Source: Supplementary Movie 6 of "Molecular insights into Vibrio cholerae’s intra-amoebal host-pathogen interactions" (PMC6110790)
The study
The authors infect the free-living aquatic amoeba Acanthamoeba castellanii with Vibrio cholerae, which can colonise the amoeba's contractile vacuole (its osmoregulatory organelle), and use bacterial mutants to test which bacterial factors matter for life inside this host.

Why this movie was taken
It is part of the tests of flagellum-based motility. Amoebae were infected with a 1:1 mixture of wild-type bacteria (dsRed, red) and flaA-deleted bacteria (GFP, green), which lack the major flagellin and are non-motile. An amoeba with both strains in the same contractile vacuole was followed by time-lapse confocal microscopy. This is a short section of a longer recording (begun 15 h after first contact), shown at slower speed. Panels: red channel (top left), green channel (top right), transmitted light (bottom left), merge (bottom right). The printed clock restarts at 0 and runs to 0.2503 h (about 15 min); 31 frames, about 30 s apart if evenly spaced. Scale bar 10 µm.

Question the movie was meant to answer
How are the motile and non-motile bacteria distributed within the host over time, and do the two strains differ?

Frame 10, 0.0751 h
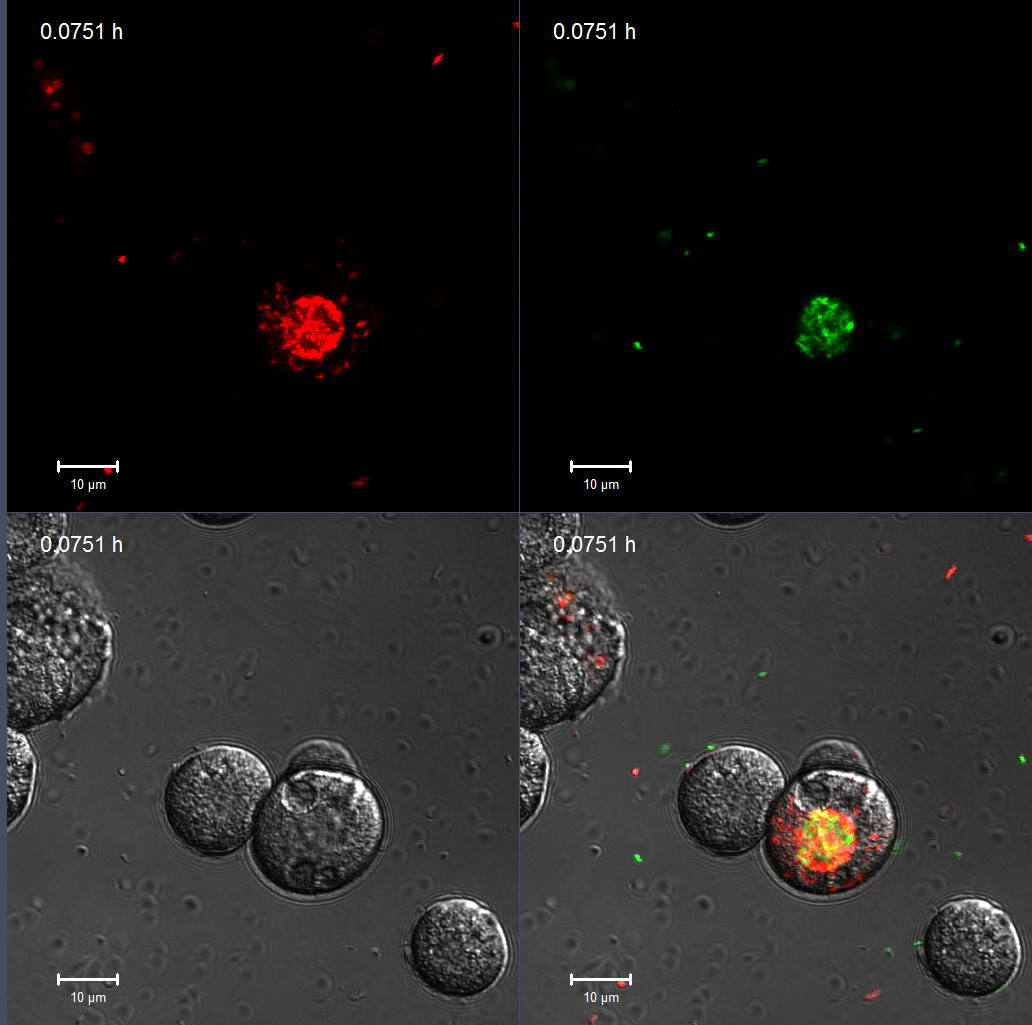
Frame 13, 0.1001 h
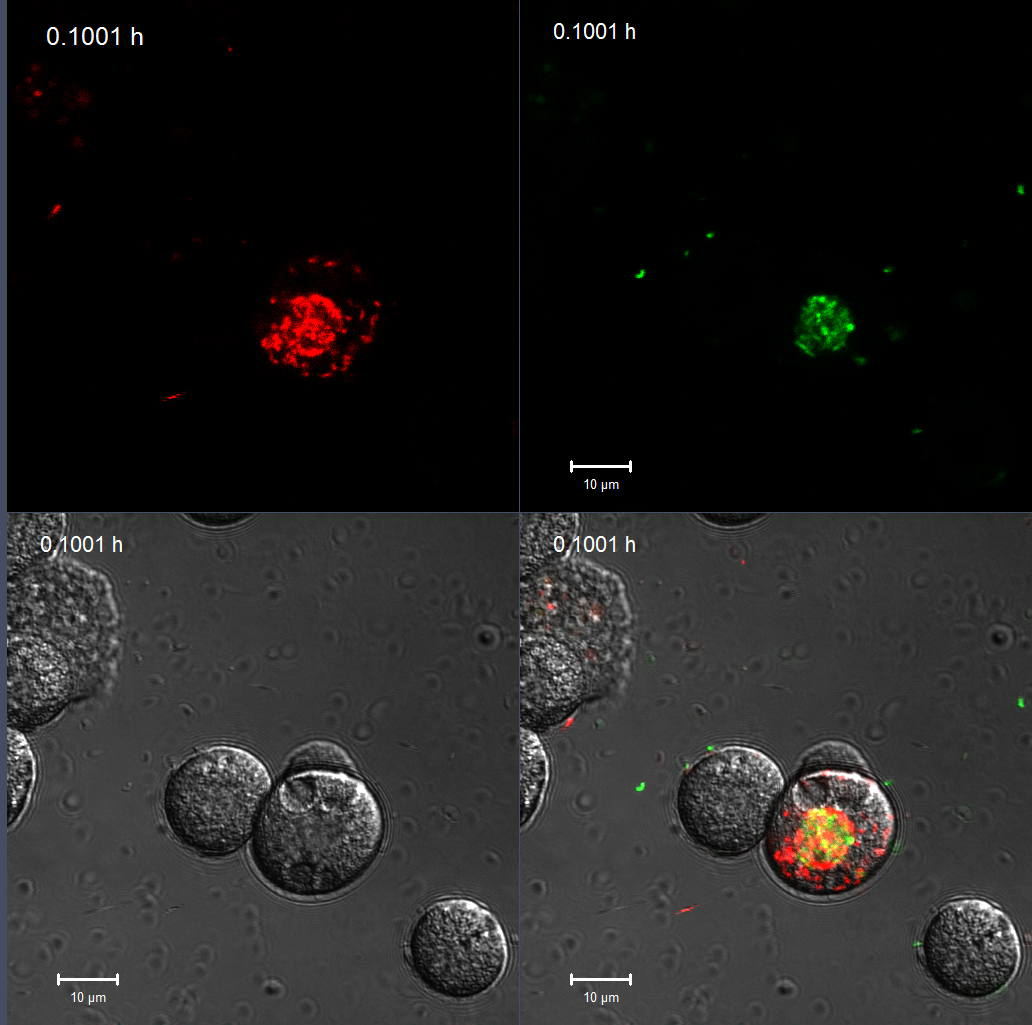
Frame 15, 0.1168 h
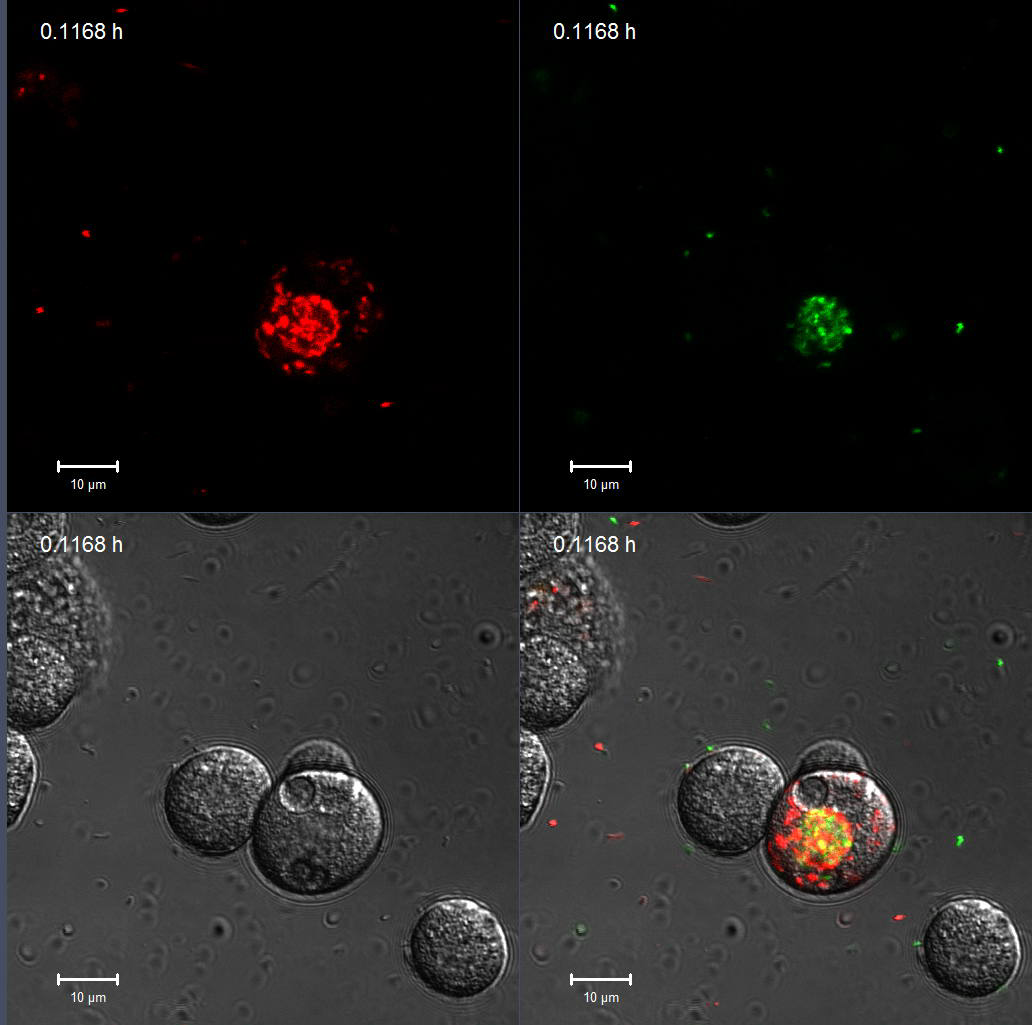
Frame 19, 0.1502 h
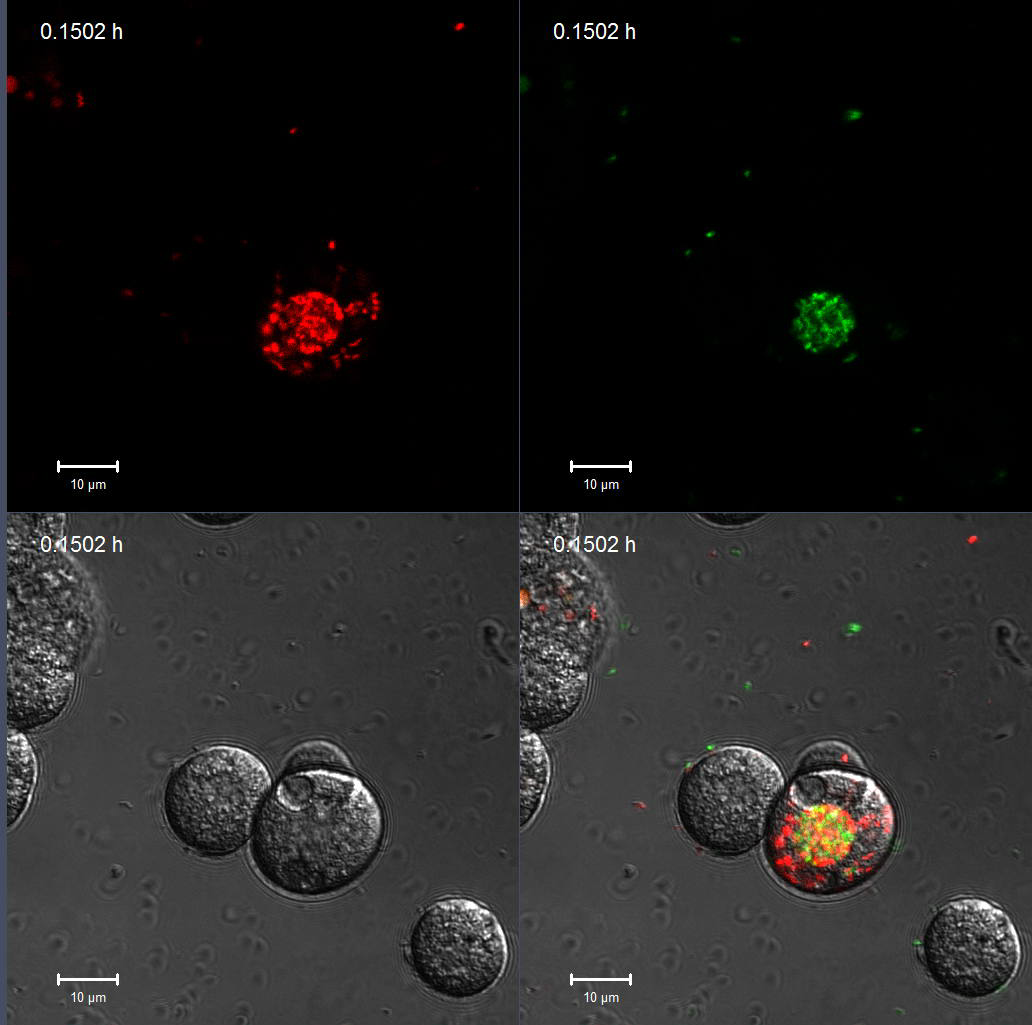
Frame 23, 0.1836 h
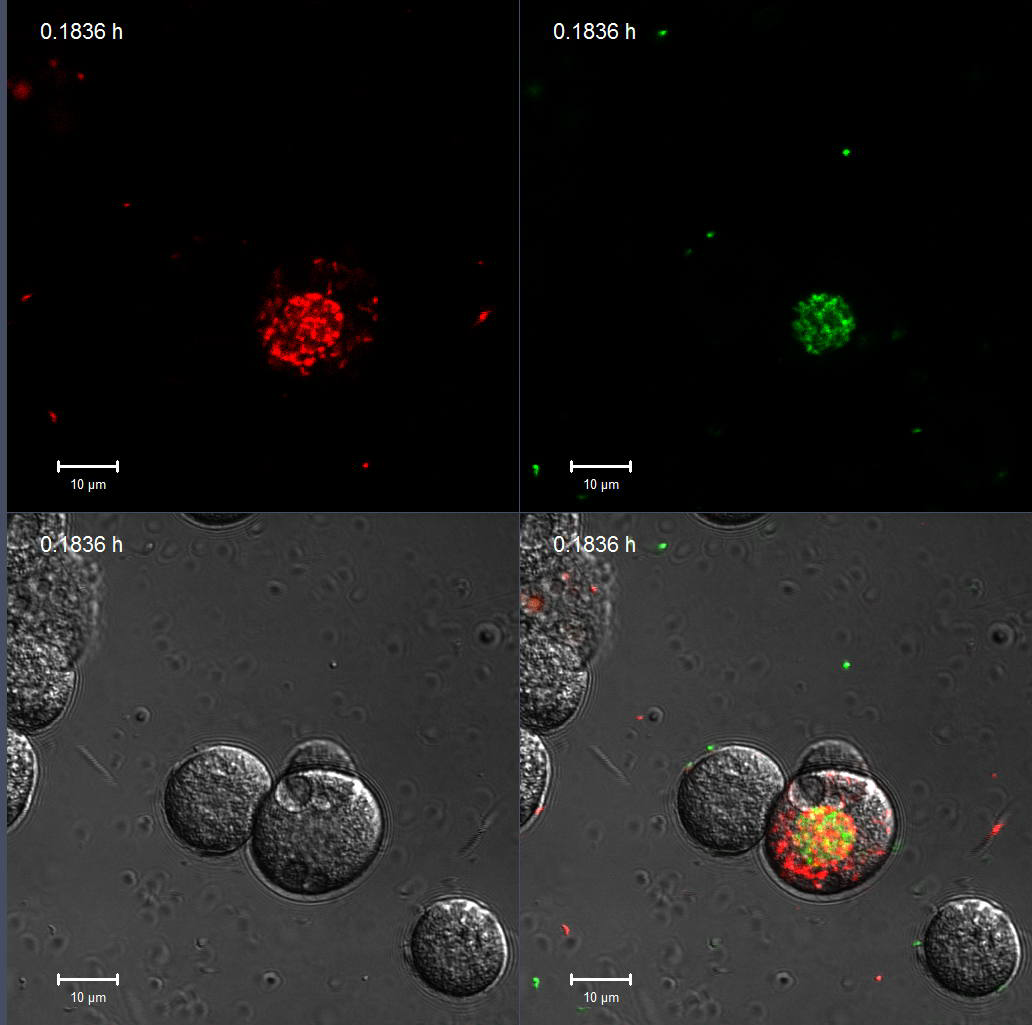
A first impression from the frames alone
Wild-type population splits: some cells disperse, but a large motile-strain fraction stays with the mutant colony. Seen: after the breach the colony's dsRed falls by about a third by 0.12 h, then nearly levels off, with a small further fall after 0.22 h. Many wild-type cells stay among the mutants for more than ten minutes, and a dsRed-poor gap separates them from part of the dispersed population. Inference: motility alone does not decide who leaves. Some genetically wild-type cells may have stopped swimming, be bound in matrix with mutants, or lie behind residual membrane. The two-phase loss suggests a free fraction and a held fraction.

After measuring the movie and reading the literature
Some swimming-strain Vibrio stay stuck with non-swimmers
In the one amoeba filmed, many cholera bacteria of the swimming strain escaped when their compartment burst, but others stayed fixed in a clump with non-swimming mutants, and fixed swimming-strain bacteria were still in that clump after the amoeba's shell opened about two and a half hours later.

What is missing comes first. This is one host and one rupture, in one plane, and no movie opened follows a wild-type-only vacuole through rupture. What holds the cells is therefore untested.

The authors use the movie to show that, after the vacuole bursts, swimming wild-type bacteria (red) enter the cytoplasm while flagellum-less mutants (green) stay. That is seen: cytoplasmic red rises roughly fifteen-fold and green does not. The first reader noticed that much red also stays. This holds. Colony red falls at 6 % per minute, then at about 1.7 %, ending near half. Clipping before the breach makes the true loss larger, and an 18 % loss of green shows that focus, bleaching or swelling contributes. So the loss slows but does not level off. The dark gap exists mainly on the upper right.

The added evidence is about movement. Over 30 s the red pattern in the colony barely changes (0.86-0.89; green 0.92), while red in the cytoplasm reshuffles (0.21-0.39). In control movies, swimming wild type in an intact vacuole scores 0.56 and the mutants 0.95-0.99, at other scan settings. Red and green patches drift together, 0.50-0.60 with all blocks against at most 0.14 by chance. So the held wild-type cells behave as part of one body with the mutants. Bleed-through is excluded, and the red strain is motile on soft agar.

The longer movies extend this in the same host. Colony red falls for about an hour, then persists. When the cyst opens, colony red neither dims (1.03) nor rearranges (0.89). But red in the cytoplasm and at the rim did not dim in this plane either (1.29, 1.08), and the late cytoplasmic red is itself fairly static. Lysis therefore shows that the colony's red persists; it does not show that the colony alone holds cells. The same mobility contrast is weaker in Movie 5.

Trapping in matrix or by packing is the likeliest cause. Cells that stopped swimming or died remain a serious alternative, and swimmers behind a membrane a weaker one.

Figure 6c shows the retained red without comment, and the model draws cells still leaving the broken vacuole but no permanently held wild type. Trapping of flagellated V. cholerae in biofilm matrix has been proposed (PMC7768729). What is left is a new setting, seen in 1 of 1 host: carrying an intact flagellin gene was not sufficient for every cell to leave the broken vacuole.

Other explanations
1. Cells that stopped swimming, or are dead or damaged, and would stay without any holding body: about 25 %, compatible with immobility. For: complete immobility; late cytoplasmic red is also fairly static. Against: nothing direct. The tagged strain itself is motile on soft agar.
2. Swimmers behind surviving membrane: about 10 %. For: round outline, no GFP leak; confined swimmers keep 0.56. Against: core red 0.86-0.89 and co-drift with green.
3. Out-of-plane cytoplasmic cells or blur: under 5 %. Against: sharp pattern, static while cytoplasmic cells move.
4. GFP bleed-through: under 2 %. Against; red/green textures do not match.
5. Bleaching, focus or colony swelling as part of the slow loss: likely contributes (GFP -18 %). Against bleaching as the whole cause: core red is flat over 21 frames of Movie 7. It affects the kinetics, not the retention.
6. Free exchange with the cytoplasm: under 5 %. Against: static core pattern over minutes.

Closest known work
Nearest opened: PMC7768729 (Bridges 2020): in V. cholerae surface biofilms wild type leaves about 6 % of biomass and ΔcheY3 about 21 %, proposed to be cells trapped in the matrix mesh. Same: cells with a working flagellum can stay trapped. Differs: no host, no mixture with non-motile cells.
PMC6110790 (source, opened): mutant retention; the retained wild type is visible but not described.
PMC5569112 (opened): matrix osmotic pressure, with a speculation about the vacuole; no held fraction.
PMC10100856 (opened): Bordetella expelled with the vacuole's content; no mixture.
Van der Henst 2016, ISME J: tried, not in the open collection, unread; it could contain related clumps.
PMC8459498 (abstract only): 12 % of a P. aeruginosa biofilm does not disperse.
Left as new: wild-type cells immobile together with non-motile mutants after vacuole rupture, in one host.

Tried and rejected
Rejected: GFP bleed-through; out-of-plane swimmers; a true plateau after 0.12 h. Dropped: exact free and held percentages, and pre-breach mobility (clipped red). Withdrawn from my first version: that Movie 7 shows loose cells leaving while the colony's stay, because cytoplasm and rim red did not fall in the plane. Replaced: co-drift values from selected blocks by values from all blocks. A first script ran out of memory before Movie 7; rerun in a check.

